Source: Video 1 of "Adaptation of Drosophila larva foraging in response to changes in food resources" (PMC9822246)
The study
The authors track freely moving third-instar Drosophila larvae on agar, sucrose, yeast or apple juice, spread evenly or in patches. They split each track into crawls, turns and pauses, and use experiments and a model to ask how these depend on the food. They compare two natural variants of the foraging gene, rover and sitter, and mutants that cannot smell.

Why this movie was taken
Tracking follows only the position of each larva in a large arena, so it does not show what the body is doing during an episode scored as a pause (no displacement). This is a close-up of one sitter larva allowed to feed on a thin layer of yeast supplemented with 0.1% Bromophenol blue. The blue-purple dye marks the food, both on the substrate and once swallowed, seen through the body wall. Single panel, colour, no labels. The larva's exact age, the frame interval, total duration and scale are not stated; no clock or scale bar is visible in the first and last frames.

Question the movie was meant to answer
What, if anything, moves during the recording, in the body as a whole and inside it?

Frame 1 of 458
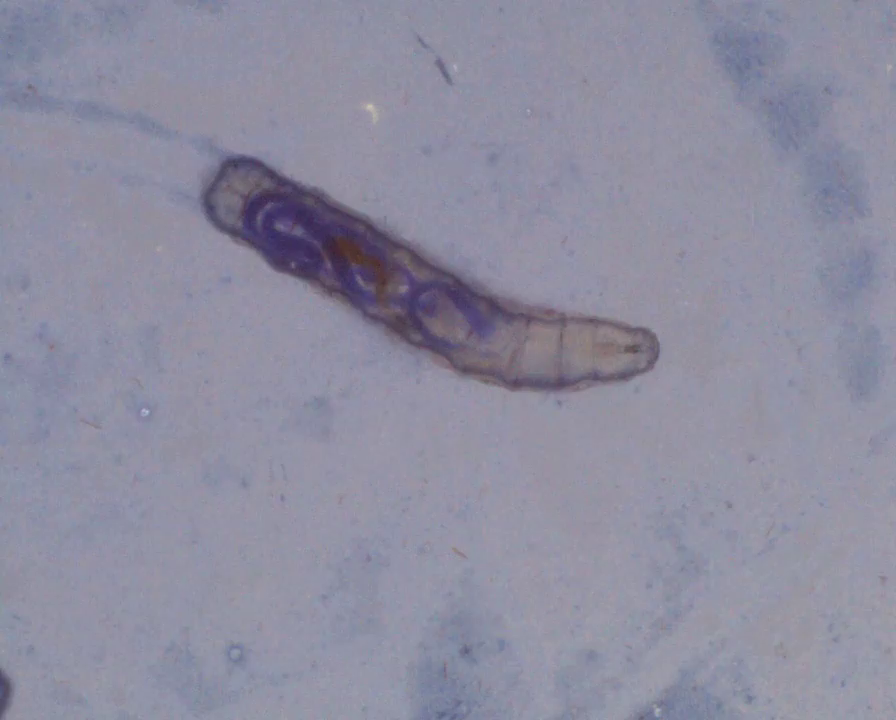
The system is a feeding larva: a muscular, segmented body wall around a long, coiled gut. Normally, mouth hooks and pharyngeal muscles take in food, the oesophagus carries it to the midgut, and visceral muscle mixes it and pushes it toward the hindgut. Crawling instead uses waves of body-wall contraction, so the gut can in principle move while the animal stays put. That is what this movie probes: whether a "pause" in tracking, defined only by lack of displacement, is real inactivity or hides feeding or digestion.

This larva has already eaten. Dyed yeast fills gut loops through the middle and rear of the body, while the front segments behind the dark mouth hooks hold little visible dye, so no large bolus is passing through the foregut. One mid-body stretch differs in hue from the rest. Bromophenol blue changes colour at low pH, so this is probably the acid region of the middle midgut, which in Drosophila is acidified by copper cells. The identification rests on dye colour and position alone.

Faint tracks in the yeast lead up to the tail, suggesting the larva recently crawled here head-first. Its body is extended and gently curved, but one frame cannot show whether it is paused, or whether the gut is contracting.

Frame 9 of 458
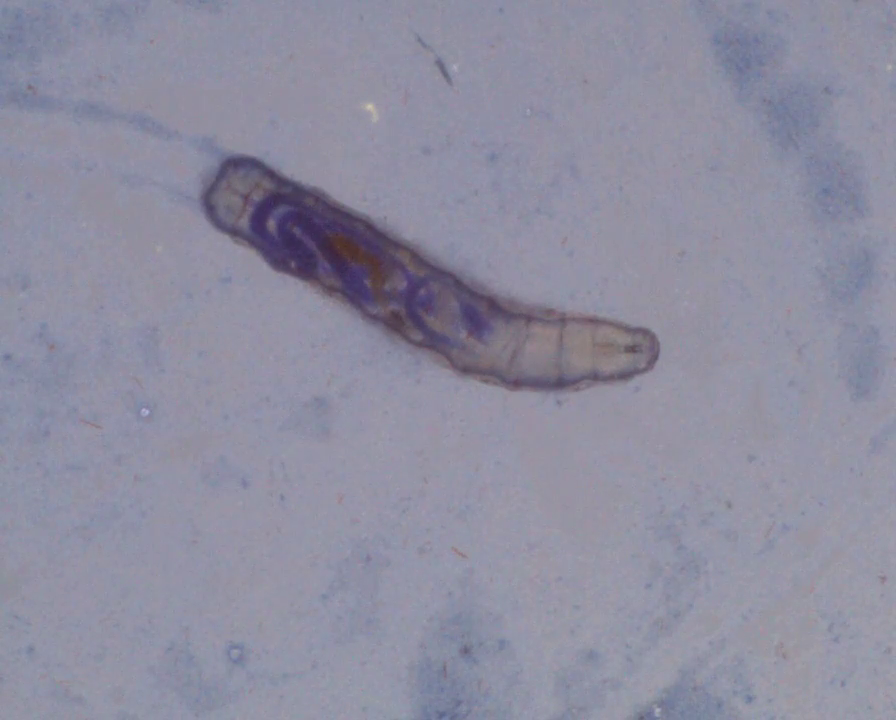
The gut is moving while the larva stays put. Its head, tail and body outline hold the same position and curve, with no body-wall wave, yet the dyed loops shift progressively inside. The rearmost loop slides headward by about 2% of body length, widening the dye-free space in front of the tail and crowding toward the next limb. A branched, undyed strand uncovered there keeps its place as the loop leaves, so it is tied to the body wall and is probably trachea rather than gut. Further forward, the dye along the top of the front loop runs into its headward limb and packs there as a dense patch, leaving the top thin, while the tail-side limb stays filled. The putative acid stretch edges slightly tailward, opposite to the rear loop, and keeps its hue.

Since the body wall is still, the likely driver is the gut's own circular and longitudinal visceral muscle, which can squeeze and slide loops lying free in the haemolymph. The ordered shift in the front loop suggests a travelling squeeze, though a loop rolling out of view could look similar. Net transport toward the hindgut is not yet shown.

The mouth hooks stay in place and no dye enters the front segments, so there is no visible sign of ingestion. So far, this looks like a locomotor pause with an active gut.

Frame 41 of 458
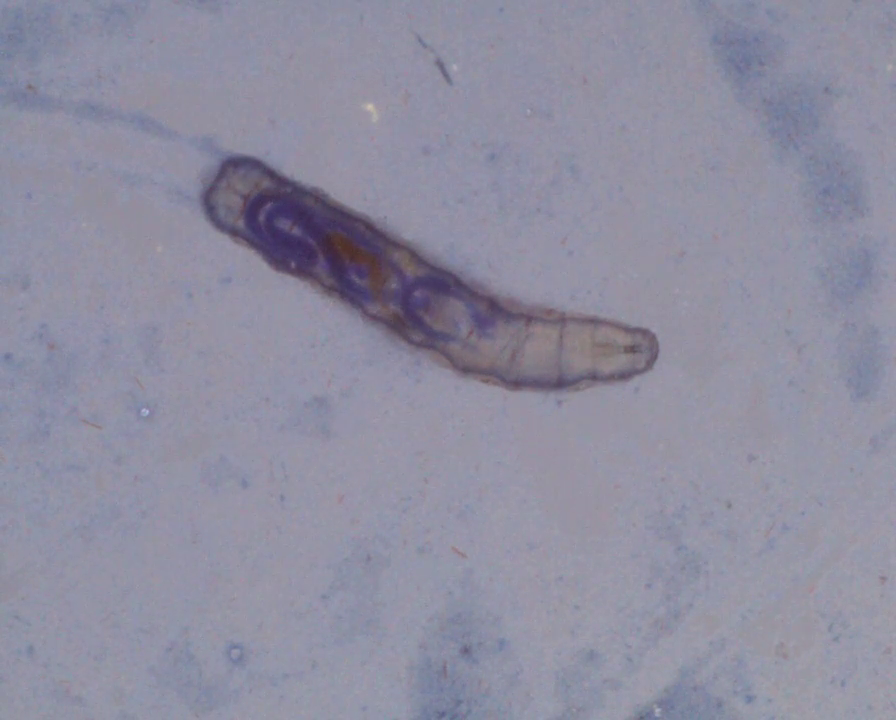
The rear gut loop completes one headward pull and lets it go, while the body wall stays still. The loop first keeps sliding headward, to nearly double the shift seen in the last note, pauses there briefly, and then slides back more slowly until it lies almost where it began. A thin dyed strand shows behind the loop at the far point and is covered again on the return; it may be hindgut or a Malpighian tubule drawn into view. A quick pull with a slower return fits shortening and relaxation of longitudinal visceral muscle, or a tug from tissue attached further forward.

The front loop then moves its own contents. The dense patch stays in the headward limb for most of the interval, then travels along the rim to the top of the arch, which becomes thick as the headward limb thins. Circular visceral muscle squeezing contents from one stretch into the next would do this, although a loop rolling within the haemolymph could contribute. Because the gut is folded, movement tailward in the body need not mean movement toward the hindgut. The putative acid stretch keeps its hue and roughly its place, so its contents do not visibly mix with neighbouring dye.

The mouth hooks hold position and the front segments stay free of dye, again giving no sign of feeding during this locomotor pause.

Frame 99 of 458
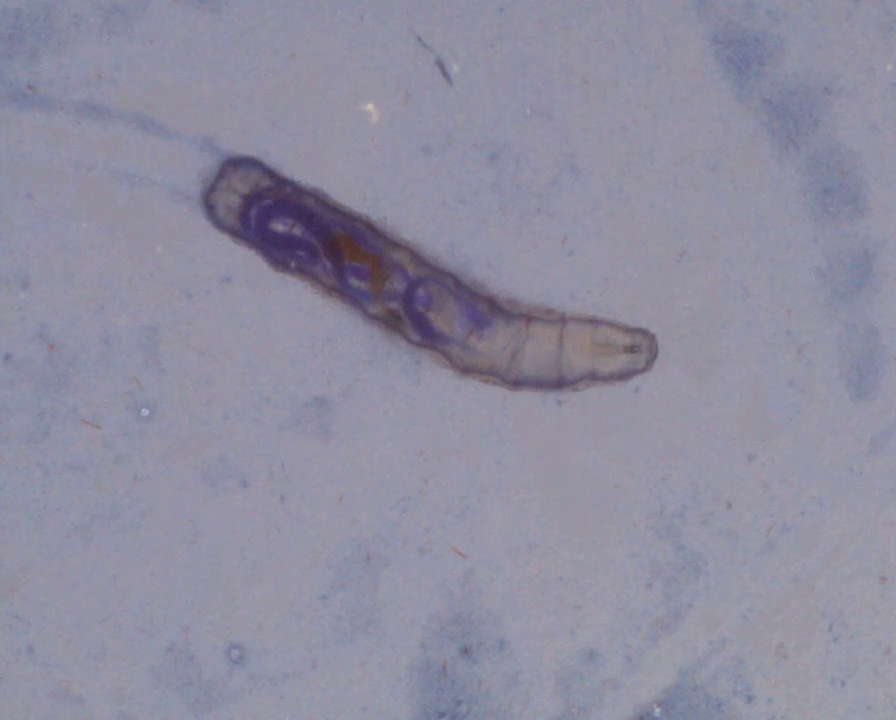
The gut goes on redistributing its contents inside a motionless body. In the front loop, the dye that had filled the top of the arch soon thins there and gathers in the tail-side limb, which becomes thick and runs further round the bend. The headward limb then fills into a broader patch more gradually. The same stretch has now emptied, filled and thinned again, which favours repeated squeezing by visceral muscle, although a loop rolling in the haemolymph could contribute.

The rear loops move too: the pale gap between their limbs opens and stays open, so these coils are probably sliding apart. The putative acid stretch bends into a more hooked shape but keeps its hue, suggesting that it is displaced or deformed without obvious mixing with its neighbours.

No net flow toward the hindgut can be read from this. The mouth hooks and dye-free front segments are unchanged, so gut motility continues without visible feeding or crawling.

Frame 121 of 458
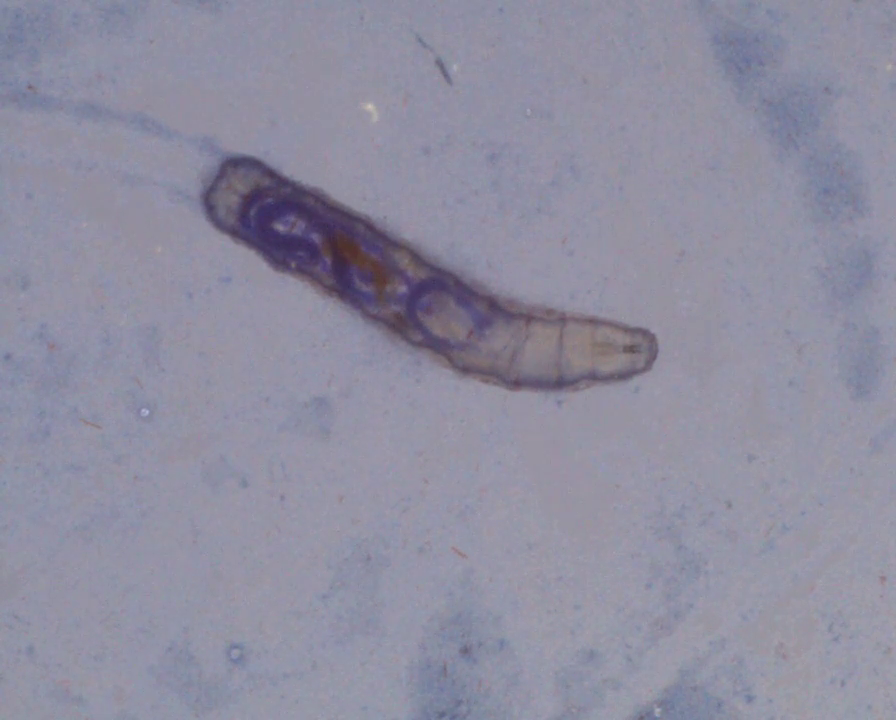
The front gut loop now sends its packed contents back the way they came, while the body wall stays still. Soon after the interval starts, dye leaves the lower bend and gathers higher in the tail-side limb, which becomes short, thick and dense. That dense region then climbs to the top of the arch, leaving the lower bend and tail-side limb thin. The order, one neighbouring stretch after another, is the reverse of the earlier passage from the top into the tail-side limb and again fits a squeeze travelling along circular visceral muscle. The tail-side edge bulges tailward as the dense part passes and then draws headward, so the contents probably stretch the tube as they go by.

Late on, the putative acid stretch straightens from its hooked shape into an oblique band. Neighbouring coils may be tugging on each other, or contracting together; the frames cannot separate these. Its hue persists, so there is still no obvious mixing with adjacent contents. The rearmost bend keeps its place, although the pale gap inside the rear coils opens further, which suggests regional movement rather than passive shifting of the whole gut.

The mouth hooks and the dye-free front segments are unchanged, with no visible feeding.

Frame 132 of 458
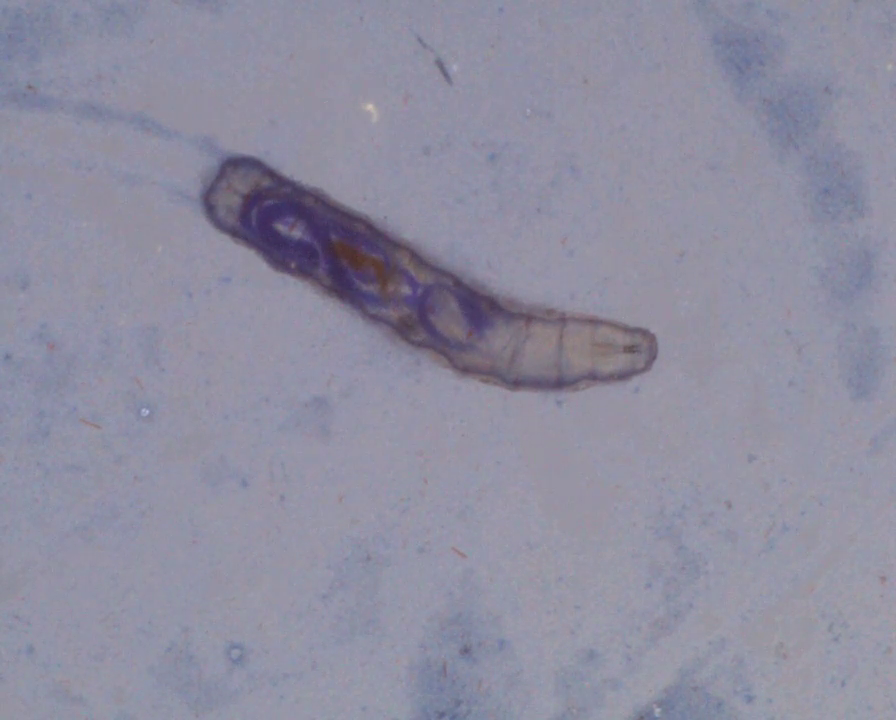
The front gut loop changes shape over this interval while the body wall stays still. The loop narrows from a rounded arch to a slanted oval as its tail-side edge slides headward, and dye builds up along its headward limb into a thick oblique band. This continues the shift away from the tail-side limb seen in the last note, so contents have probably been squeezed back along the loop by visceral muscle. Because the loop also changes its outline, tilting or rolling of the tube likely contributes, and dye density alone cannot separate the two.

The putative acid stretch moves slightly headward and becomes more compact, keeping its hue. Its shift in the same direction as the front loop's tail-side edge suggests that neighbouring coils are pulled along together, perhaps by longitudinal muscle shortening, though independent contractions are possible. The rearmost coils change less.

The mouth hooks and dye-free front segments show no sign of feeding.

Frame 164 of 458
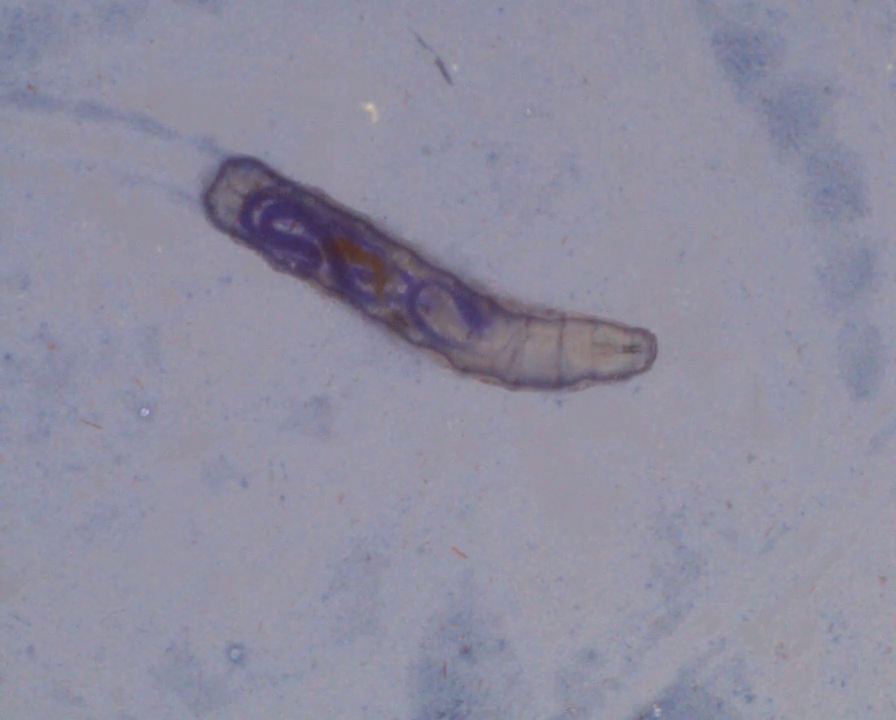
The front gut loop relaxes back toward its earlier shape, while the body wall stays still. For most of the interval it keeps its slanted oval. Late on, its tail-side edge slides tailward and the loop widens again, undoing much of the headward shift in the last note. This supports a reversible pull, in which visceral muscle shortens and then lets the loop spring back, rather than steady transport. Dye stays concentrated in the headward limb as a dense oblique band, so the loop's position recovers without its contents returning to the tail-side limb.

The putative acid stretch bends again into a hook, starting before the front loop shifts. Neighbouring coils are therefore not simply moving in lockstep, although they may still tug on each other. Its hue persists. In the rear coils, the pale central gap narrows, so its earlier opening was also reversible.

The mouth hooks and dye-free front segments still show no sign of feeding.

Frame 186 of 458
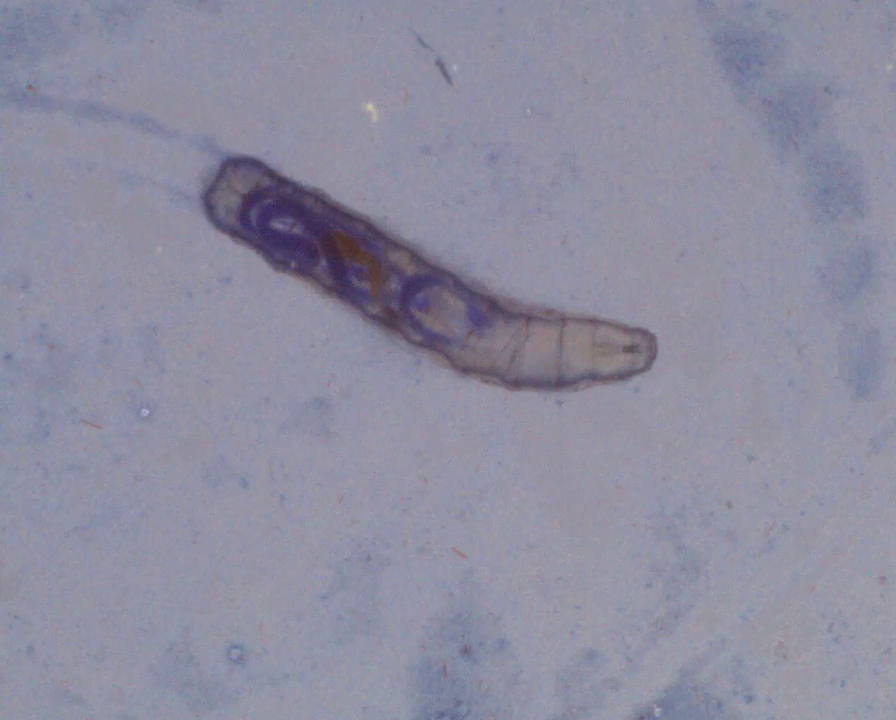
The front gut loop now sends much of its contents back from the headward limb toward the tail-side limb, while the body wall stays still. The dense oblique band first persists in the headward limb. Dye then lies along the top of the arch, and finally thickens the tail-side limb, leaving only a small patch at the headward end. This ordered passage is what a squeeze travelling along circular visceral muscle would produce. The loop also becomes rounder, so rolling may contribute, but a change of outline alone explains the sequence less well.

The last note found the loop's position recovering without its contents; the contents now follow, after a delay. That strengthens the case for back-and-forth mixing, with no net transport toward the hindgut shown.

The putative acid stretch stays hooked and keeps its hue, and the rear coils change little, so the strongest activity is regional. The mouth hooks and dye-free front segments still give no sign of feeding.

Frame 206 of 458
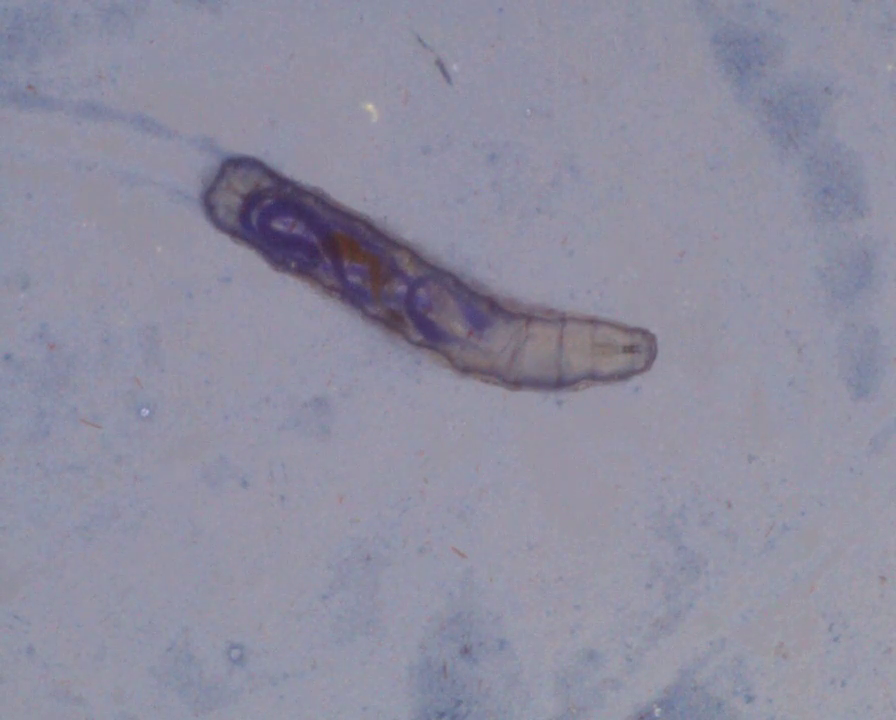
The front gut loop carries its dense contents on down the tail-side limb, while the body wall stays still. The thick region first fills the upper part of that limb, then slides along it toward the lower bend, so the top of the arch and finally the upper limb are left thinner. This continues the ordered passage of the last note and repeats the earlier filling of the same limb, as expected of a squeeze travelling along circular visceral muscle. As the dense part leaves the upper limb, the loop's tail-side edge draws a little headward and its outline begins to slant, so the bulge there was probably partly a tube stretched by its contents. Longitudinal muscle or tugging by neighbouring coils may add to the change of shape, and rolling could account for part of it. A modest oblique band stays on the headward limb.

The putative acid stretch stays hooked, with its bend becoming more angular, and keeps its hue, so there is still no obvious mixing with adjacent contents. The rearmost coils change little. The mouth hooks stay in place and the front segments remain free of dye: gut motility continues without visible feeding or crawling, and no net transport toward the hindgut can be read.

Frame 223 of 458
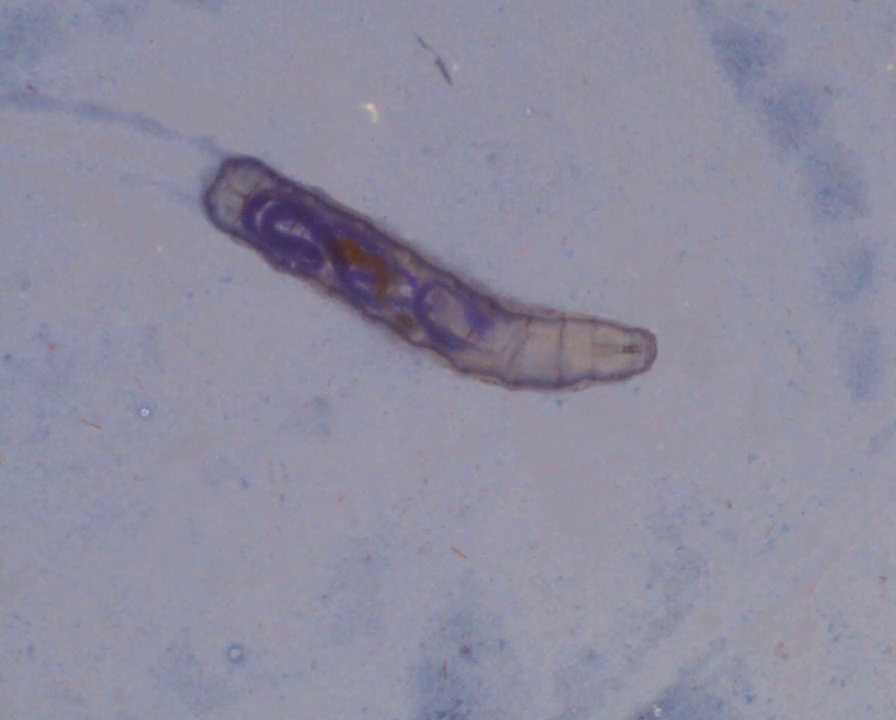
The front gut loop packs its contents into the lower bend, while the body wall stays still. The dense region slides out of the tail-side limb and comes to rest further round, as a thick, dark stretch along the lower bend that tapers toward the front segments. The tail-side limb behind it is left slim. The dye has therefore moved on along the tube rather than spread out, which fits circular visceral muscle squeezing it as far as this bend. As the limb empties, its tail-side edge slides headward and the loop narrows into a slanted oval, so rolling or a pull from neighbouring coils may also take part. The headward band stays but looks broader and less sharply bounded.

The putative acid stretch shifts headward in the same period and loses its angular bend: its headward arm shortens and thickens, giving a compact, curved shape of the same hue. The shared direction suggests that this coil and the front loop are drawn along together, and its contents are still not obviously mixing with neighbouring dye. The rearmost bend moves only slightly. The mouth hooks and dye-free front segments again show no feeding, and no net transport toward the hindgut is evident.

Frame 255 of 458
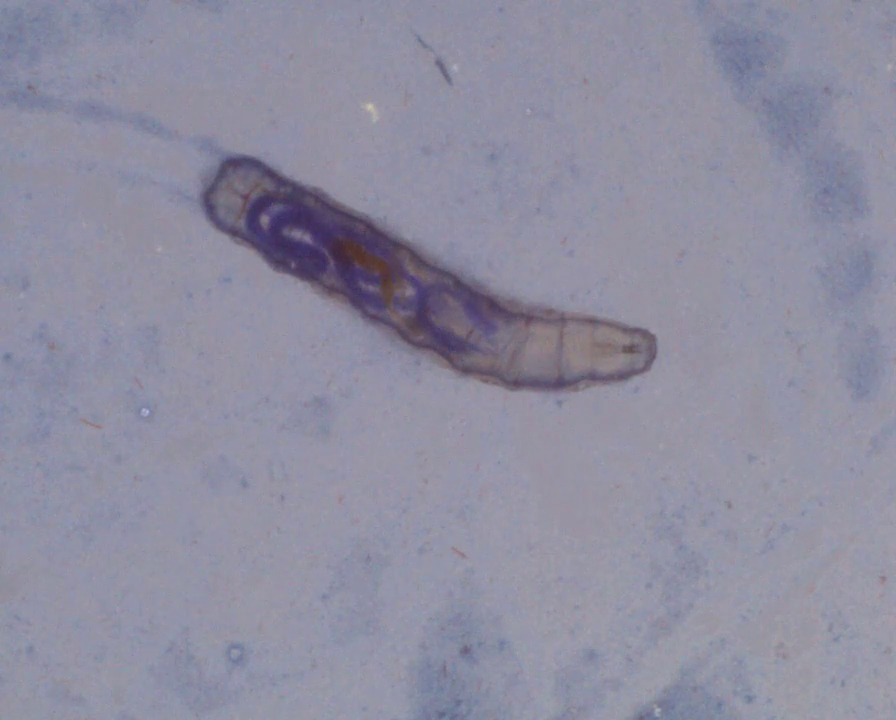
The front gut loop holds its contents in the lower bend for the whole interval, while the body wall stays still. The tail-side limb draws a little further headward at first and then stops, so the loop keeps a slanted oval with a thick lower bend, a slim tail-side limb and an oblique band on the headward limb. Dye has now stayed at this end of its path much longer than it takes to cross the loop. The gut therefore alternates quick passages with long rests, as would be expected if circular visceral muscle contracts intermittently and some hold, such as a sustained constriction or the bend itself, keeps the contents from running on. That hold is a guess.

The putative acid stretch creeps headward and its compact mass draws out into a longer, thinner hook, undoing the bunching of the last note. Its hue stays distinct, so its contents are being spread within that region without obvious mixing with neighbouring dye. The rear coils also creep headward, and in the last few frames this quickens: the rearmost bend begins to leave the tail, and the pale gap between its limbs lengthens. The slow shared drift suggests tension building along a common length of gut.

The mouth hooks and dye-free front segments remain unchanged, so gut motility continues without visible feeding, and net transport remains undetermined.

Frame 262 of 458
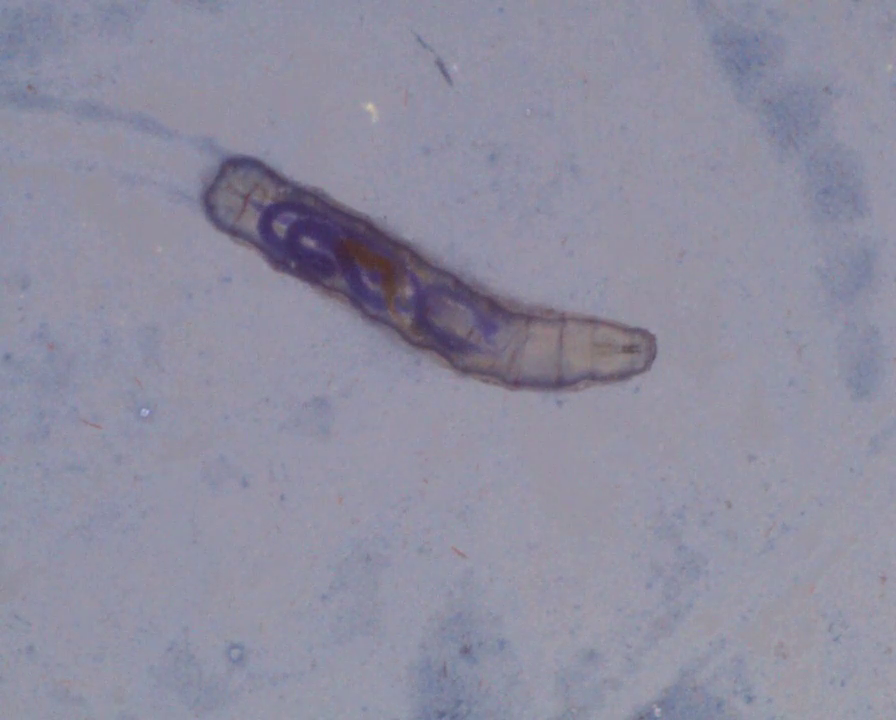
The rear gut coils now become the most active region, while the body wall stays still. Over these few frames the rearmost loop slides quickly headward, by about 2–3% of body length, widening the clear space in front of the tail, and the neighbouring limbs separate into two distinct nested bends. This repeats the headward pull with which the movie opened, so it is a recurring movement. Because the tail stays in place, the gut itself is probably being drawn forward by its longitudinal visceral muscle, or by a pull from coils or attachments further forward. A short, thin dyed strand again becomes visible behind the rearmost bend. It may be part of the hindgut pulled straight as the loop moves away, or a Malpighian tubule; there is no defecation to show transport through to the anus. The branched, undyed strand beside it keeps its place and is probably trachea on the body wall.

The putative acid stretch moves headward with the rear coils, thickens at its bend and becomes more angular, keeping its hue, so movement of the two regions may be linked. The front loop changes less, its contents still packed in the lower bend. The mouth hooks and dye-free front segments still show no feeding.

